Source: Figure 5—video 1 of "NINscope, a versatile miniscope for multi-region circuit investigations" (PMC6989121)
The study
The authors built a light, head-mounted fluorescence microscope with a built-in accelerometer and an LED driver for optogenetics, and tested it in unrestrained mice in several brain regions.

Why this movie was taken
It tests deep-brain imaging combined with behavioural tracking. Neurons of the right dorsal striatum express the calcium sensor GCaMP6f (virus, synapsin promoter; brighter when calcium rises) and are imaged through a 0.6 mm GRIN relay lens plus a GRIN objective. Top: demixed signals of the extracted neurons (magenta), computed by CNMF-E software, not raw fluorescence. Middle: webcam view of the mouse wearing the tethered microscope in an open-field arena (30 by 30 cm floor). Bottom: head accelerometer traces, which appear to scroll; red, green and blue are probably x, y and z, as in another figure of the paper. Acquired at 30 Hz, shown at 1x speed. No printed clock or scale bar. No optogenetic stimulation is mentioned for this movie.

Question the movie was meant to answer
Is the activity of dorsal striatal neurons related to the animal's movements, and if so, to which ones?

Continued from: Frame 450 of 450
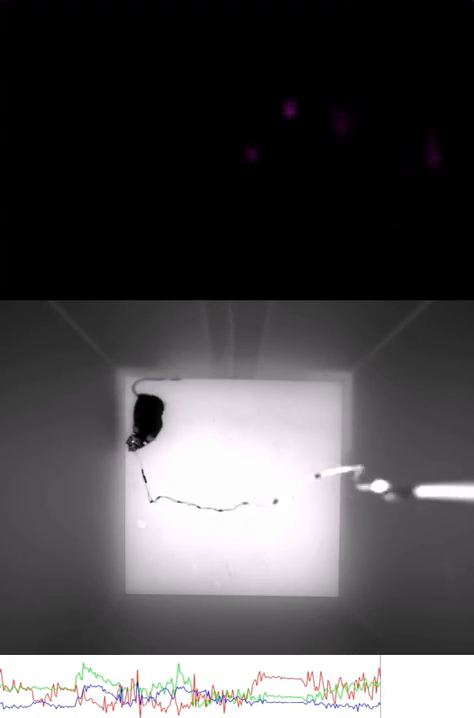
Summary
The dorsal striatum integrates cortical and thalamic input, with dopamine tuning its response. Most of its neurons are GABAergic projection cells, known to stay quiet until enough excitation converges. GCaMP6f reports their bursts, and its slow decay outlasts the firing. The signals shown jump within a frame from darkness to peak and then decay smoothly, as CNMF-E's spike-driven calcium model prescribes (PMC5871355). Dark periods therefore mean no detected burst, not no firing.

In this 15 s movie, sparse signals faded first, then individual neurons lit in turn as the mouse stretched, turned left and reared (0.5–4 s). Two cells lit 0.13 s apart around the descent and left swing (4.3–4.4 s). No new transient then began for almost 6 s, although the mouse walked, stopped, turned left by about 70° and again by about 65°, and reached to the wall.

One neuron broke this silence at 10.3 s, during a left swing. Six more lit over 0.1 s from 11.2 s, and others joined until 12 s as the mouse swung left, stretched and raised its head at the wall. Most faded while this posture was held. One cell fired as it broke (13.6 s), and signals declined through the final right turn.

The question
The movie answers this partly. Bursts coincide with some posture changes and movement starts: the first rear and descent (frames 81–137), the left swing, stretch and head raise (337–359), and the end of that posture (407). Steady walking (149–154) and posture holding added little.

The relation is selective. Left turns at 156–229 and 257–307 and the wall reach at 244–257 drew no response, while the burst at 407 accompanied a rightward movement. This argues against a simple code for movement amount or contraversive turning, but not against a contraversive preference: in other recordings striatal neurons favour contralateral turns while each responds unreliably (PMC11057506). Movements appear in the webcam about 0.27 s after the accelerometer traces, so the movie shows association but cannot establish whether firing leads movement, which variable is encoded, or whether firing drives it.

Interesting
1. *Some neurons are recruited repeatedly, but with different partners.* The central cell fires at frames 16 and 337, two cells active singly around the rear and descent (102, 129) rejoin the later ensemble, and one lateral cell fires near two left swings (133, 309). Others never return. This fits flexible membership better than a fixed group. Confidence is high for the recurrence, low for its meaning. Longer recordings could compare co-activity with shuffled data, after checking demixing errors against raw fluorescence.

2. *Firing before movement is not established.* The group at 337–340 lights up to about 0.2 s before the visible sweep, but the webcam probably runs later than that lead. Confidence is high for the delay between traces and video, low for the true order, because the calcium clock cannot be checked here. A light flash recorded by all streams, followed by alignment of many events to accelerometer onset, would settle it.

3. *Similar left turns engaged these cells unequally.* Behavioural sequence, motivation, dopamine or simple unreliability could explain this. Confidence is high that responses differ, low for the mechanism. One could match turn speed and size across contexts, image D1 and D2 cells separately, and manipulate dopamine.

